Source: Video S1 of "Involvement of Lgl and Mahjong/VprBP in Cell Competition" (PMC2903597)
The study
The authors study Mahjong (VprBP), a protein that binds the tumour suppressor Lgl, in Drosophila wing discs and in cultured MDCK dog kidney epithelial cells. They ask how cells lacking it behave beside normal cells.

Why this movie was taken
It is one of two movies of the mixed-culture knockdown condition; a third, without tetracycline, is the control. MDCK cells carrying a tetracycline-inducible Mahjong shRNA were labelled with the green dye CMFDA and mixed 1:10 with unlabelled normal MDCK cells. Tetracycline is present, so the green cells are knocked down; they also express a low level of GFP. The unlabelled neighbours may not be visible. The text says EthD-1, which glows red in cells with damaged membranes, was added; whether the red channel is displayed is unsure. Single panel. Images every 10 min for 60 h, fluorescence every 30 min; Methods give 24 h of incubation with tetracycline before filming. No printed clock or scale bar is seen in the first and last frames.

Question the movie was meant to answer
What do the green Mahjong-knockdown cells do over time when surrounded by normal cells?

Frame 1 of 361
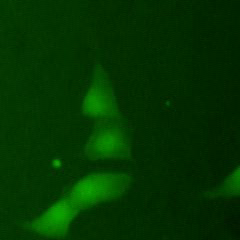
MDCK cells form a flat epithelial sheet in which each cell grips the substrate and its neighbours through cadherin junctions, and a cell that dies or is pushed out is normally extruded while the neighbours close the gap. Here Mahjong, a partner of the polarity protein Lgl, is being depleted by tetracycline-induced shRNA in a minority of cells, about one to ten normal ones. The experiment asks whether those cells can hold their place in the sheet when normal cells surround them.

After about a day of induction, the knockdown cells still look attached and spread. Four lie in a loose chain, with a fifth to one side, and all have broad, angular bodies, some tapering to thin points, with the CMFDA/GFP signal strongest where the cell is probably thickest, around the nucleus. Their retained cytoplasmic label argues that their membranes are intact, and no EthD-1 signal is evident, though that channel may not be displayed. The straight-edged dark strip between two of them is probably occupied by an unlabelled normal cell, but neighbours cannot be seen directly. Two small, round labelled bodies nearby may be fragments of cells that died earlier, or simply debris. Nothing yet distinguishes these cells from healthy ones.

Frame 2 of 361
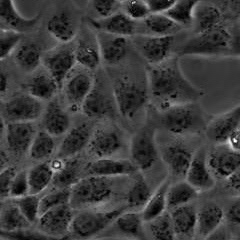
The knockdown cells are still integrated in the sheet. This frame is phase contrast, so the missing CMFDA/GFP signal says nothing about cell loss. At the sites of the four chained labelled cells lie flat, spread bodies with granular cytoplasm, similar in texture to their unlabelled neighbours and not rounded or phase-bright as detaching cells would be. At about a day of induction, then, any loss of Mahjong has not visibly altered their attachment.

The normal cells now come into view. They press against the chained knockdown cells on nearly all sides, and the dark strip between two of them is indeed an elongated unlabelled cell. The layer is not fully closed, though: bare patches remain near the upper edges, where bordering cells could still spread.

The larger labelled speck is a small refractile sphere, much smaller than a cell and apparently resting on the sheet, which fits a fragment of an earlier-dying cell better than a living one.

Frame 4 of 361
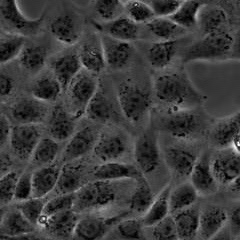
The sheet holds steady over these 20 minutes. Followed by position, because no CMFDA/GFP signal is shown here, the chained knockdown cells stay flat and keep the same neighbours; none rounds up, shrinks or lifts. The slight displacement they all share is drift of the field, not migration. The bordering cells have not visibly advanced into the bare patches either, so nothing yet suggests that the knockdown cells are being squeezed out, though 20 minutes is short for either change.

The one clear traveller is the small refractile sphere. It moves roughly two cell lengths, stopping each time where cell borders meet, while the cells beneath hardly shift. It is therefore not held by junctions or focal adhesions and probably rolls along the grooves between cells, pushed by medium flow. Where it lay, the border between the two cells is continuous, with no gap to close. That strengthens the earlier reading of a loose remnant rather than a cell now leaving the sheet, though its origin remains unseen.

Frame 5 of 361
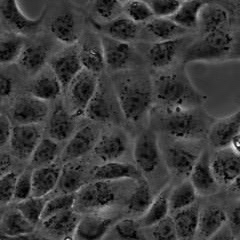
The cells stay firmly anchored in the sheet over these ten minutes while remaining active inside. Borders between neighbours keep their course and no cell body lifts or shrinks, yet the dark granules around many nuclei have rearranged. These granules are probably vesicles, lipid droplets or mitochondria being moved along the cytoskeleton, which needs energy and argues that the cells are alive. Knockdown cells cannot be told from normal ones by their contents at this stage, and the free edges at the bare patches have not visibly advanced.

One cell near the lower margin now looks smoother and darker, with its granules less distinct. It may be starting to thicken, as cells do before rounding for division or before extrusion, but a focus shift could look the same, so this needs later frames.

The refractile sphere has moved on again by about a cell length, leaving the cells beneath intact, as expected of a loose remnant.

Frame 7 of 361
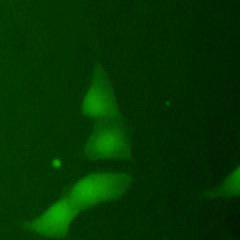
A normal cell, not a knockdown one, is the first to change shape. The cell near the lower margin that had turned smooth and dark next drew in, its edge becoming phase-bright, so it really was thickening. Its site carries no CMFDA/GFP signal and lies beside the lowest labelled cell, outside that cell's border. Rounding for mitosis is the likeliest reading, since MDCK cells are still proliferating at this density, but early death or detachment would look similar until two daughters or blebs appear.

The labelled view shown here is the opening image repeated, so it cannot tell whether the knockdown cells have kept their dye or their shape since then. Phase contrast just before is the better witness: at the chained sites the cells still lie flat and granular, and the elongated unlabelled cell still separates the middle pair, so no elimination has begun after roughly 40 to 50 minutes.

The refractile sphere has already travelled off the lower edge of the field in phase contrast, leaving intact cells behind it, which supports a loose, dye-bearing remnant. Its spot in the labelled view is only its starting position.

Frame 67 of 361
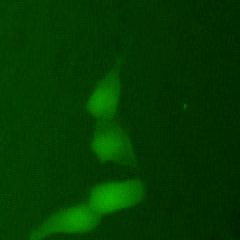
Normal cells are multiplying against the Mahjong-knockdown cells and reshaping them, but after about 9 to 11 h of filming they have not displaced them. The normal cell that was rounding at the lower margin split into two daughters, which flattened beside a bare patch, so it was in mitosis. Two unlabelled cells touching the uppermost knockdown cell then rounded and most likely divided, some 2 to 3 h apart, and their small daughters packed against its flank. That flank was indented while they divided and straightened afterwards, which shows that the knockdown cell yields to local pressure and recovers.

The same four cells remain in the chain, bright with CMFDA/GFP; in phase contrast those that can be matched lie flat, with visible nuclei and granular cytoplasm. The uppermost is narrower, the next has withdrawn part of its lower border into a notch, the third is more compact, and the lowest has stretched into a long tail. A small normal cell occupies the gap between the middle pair, so it is probably pressing in as junctions are renegotiated. Tight packing alone could cause all this, so it is not evidence of competition. The unchanged count means no net division of the knockdown cells.

The fifth cell has left the view, probably as the sheet drifted by about half a cell, so its fate is unknown.

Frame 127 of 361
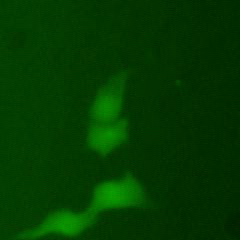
The upper two Mahjong-knockdown cells are being compacted, but after about 17 to 21 h of filming (some 41 to 45 h in tetracycline) none of the four has been eliminated. Since the last note this pair has given up about a tenth of its shared labelled area. The second cell has lost its broad side extension and become a compact, angular body. In phase contrast, its pointed lower corner sits where two normal cells meet, so the space between the middle pair is now filled by at least two neighbours, and the uppermost cell has drawn in its long tip.

The lower two have changed shape rather than lost ground: together they cover as much area as before. The third has spread new corners upward and sideways, and the lowest has drawn out into thin processes, one reaching the third, so adhesion remains dynamic and squeezing by neighbours is not general.

The upper two cells keep flat outlines and recognisable nuclei, and all four retain label, which argues against membrane rupture. A dark granular clump beside the third cell's nucleus could be vacuoles or a remnant on top; it deserves following. The unchanged count again shows no net division. Compaction could precede extrusion, but growing density alone would also explain it.

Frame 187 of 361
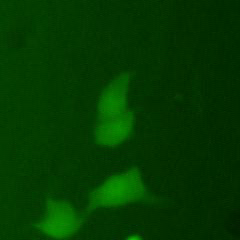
Normal cells are dividing beside the Mahjong-knockdown cells, which keep being reshaped but are still not eliminated after about 26 to 31 h of filming (some 50 to 55 h in tetracycline). Just before this frame, a rounded, phase-bright unlabelled cell above the lowest labelled one gave way within 10 to 20 minutes to two adjacent dark bodies that flattened again, most likely sister cells after mitosis. Such divisions add crowding, whereas the four chained cells show no net division.

The lowest has pulled in its long processes to a compact body with short spikes. The second has lost its lower point and abuts the first more closely, while the third still extends a thin process. In phase contrast, the lower three lie flat with granular cytoplasm, and the clump in the third has not led to rounding, which weakens any reading of it as imminent death.

A small, intensely labelled, phase-bright body now sits at the lower margin. It is probably a rounded knockdown cell or remnant, but its origin was off-screen, so it cannot be counted as an extrusion.

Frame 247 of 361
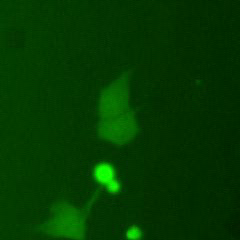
A Mahjong-knockdown cell is now being lost from the sheet, after about 34 to 41 h of filming (some 58 to 65 h in tetracycline). Within about an hour or two of the last note the third chained cell, flat until then, drew in its border from one or two images to the next and filled with refractile granules. Over the following 4 to 5 h it contracted into a phase-bright, intensely labelled sphere. The normal cells dividing nearby round and split within about an hour, so this was not ordinary mitotic rounding. Flat unlabelled cells now occupy its former territory, as expected if neighbours closed beneath an extruded cell.

About an hour before this frame the sphere pushed out a smaller lobe, and over the last half hour or so its smooth edge turned lumpy. The unequal sizes fit apoptotic blebbing better than mitosis. Rounding probably concentrates the CMFDA/GFP; its retention argues against membrane rupture so far, though the labelled view was taken before the surface turned lumpy.

The other three remain flat, though slightly dimmer, and the lowest keeps a thin process reaching the sphere, perhaps a tether. An unlabelled cell beside the second is rounding, probably for mitosis. My earlier reassurance about the third cell did not hold, but one loss does not prove that normal neighbours caused it.

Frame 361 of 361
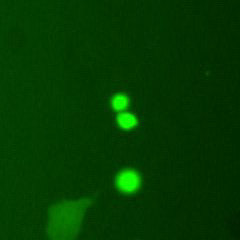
The sheet has now shed most of its Mahjong-knockdown cells: by the end of about 50 to 60 h of filming (some 74 to 84 h in tetracycline), three of the four chained cells have lost their flat bodies. The upper two stayed flat until about 43 to 52 h, then crumpled together between two successive phase images, about ten minutes apart. Their borders turned refractile, the label drew into fibrous strands, and within about an hour both were compact, bright bodies covering less than half their former area. Such synchrony suggests that tension or a damaging signal passed across their shared border, but nothing here reports which.

The third cell can be followed throughout. Its smaller lobe fused back within about two hours of appearing, so this was neither division nor fragmentation, and the body then stayed round. It shifted by about half its width around the time the lowest cell's process let go, which fits a tether giving way. The lowest cell itself is still flat.

Normal cells, small and tightly packed, form a continuous layer around all three bodies, and one divided between them, as expected after apical extrusion. Retained CMFDA/GFP argues against membrane rupture, although dark inclusions suggest the bodies are dying. The losses fit elimination by normal neighbours; later work reports that Mahjong-knockdown MDCK cells competing with normal ones die through JNK signalling [PMC13382627]. Excluding a defect intrinsic to the knockdown needs pure knockdown cultures.

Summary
MDCK cells hold their place in an epithelial sheet by gripping the substrate and each other, and neighbours can close the gap when one leaves. Times here are ranges, because labelled views are inserted between phase images without taking up time: at one phase image per 10 min the film lasts 50 h, against the stated 60 h. Four Mahjong-knockdown cells in a loose chain stayed flat for about 26–31 h while normal cells divided around them, at one point indenting the uppermost cell. The upper pair slowly lost about a quarter of its shared area; the lower pair did not shrink beforehand. At about 27–32 h the third cell retracted its borders, and over 4–5 h it became a bright sphere. It later pushed out a lobe, took it back within about 2 h, and remained a sphere beside its old site to the end. At about 43–52 h the upper two collapsed together within about ten minutes and were compact bodies within an hour. The lowest was still flat at the end. Normal cells formed a continuous layer around the three bodies.

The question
Surrounded by normal cells, the Mahjong-knockdown cells first persist, then round up and lose their flat place in the sheet. Three of the four did so, probably by apical extrusion. The second tetracycline movie shows the same kind of loss, with at least two labelled cells collapsing into bright bodies at different times. In the no-tetracycline movie three labelled cells became five and none was lost, although the sheet around them also grew crowded. That makes crowding, dye or imaging alone an unlikely cause and points to the knockdown. It does not show that normal neighbours are required, which needs pure knockdown cultures. The captions of the companion movies call the loss apoptosis, but this film does not report death directly: the bodies retain CMFDA/GFP, and no EthD-1 signal distinct from the label is visible. Few cells are followed in each movie.

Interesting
First, the losses took two forms: the third cell contracted over hours, while the upper pair failed together within minutes. Touching cells may pass on tension or a death signal, or a shared history may bring both to the same threshold (sure of the timing, unsure of the cause). Confocal side views with junction, actin and active-caspase reporters, with the shared junction cut in some pairs, would test it.

Second, the four knockdown cells showed no net division, while normal neighbours divided repeatedly and the uninduced labelled cells in the control divided too, so the label itself does not stop division. Mahjong depletion may slow the cell cycle, but four cells could miss division by chance (low to moderate confidence). FUCCI reporters in mixed and pure cultures would separate these.

Third, compaction came before the loss of the upper pair but not clearly before that of the third cell. MDCK cells lacking the polarity protein Scribble are killed by crowding through raised p53 [PMC4848481], and Mahjong-knockdown cells may share that sensitivity only in part (a guess). Stretch-and-release compaction of pure knockdown sheets, with p53 and JNK reporters, would test it.

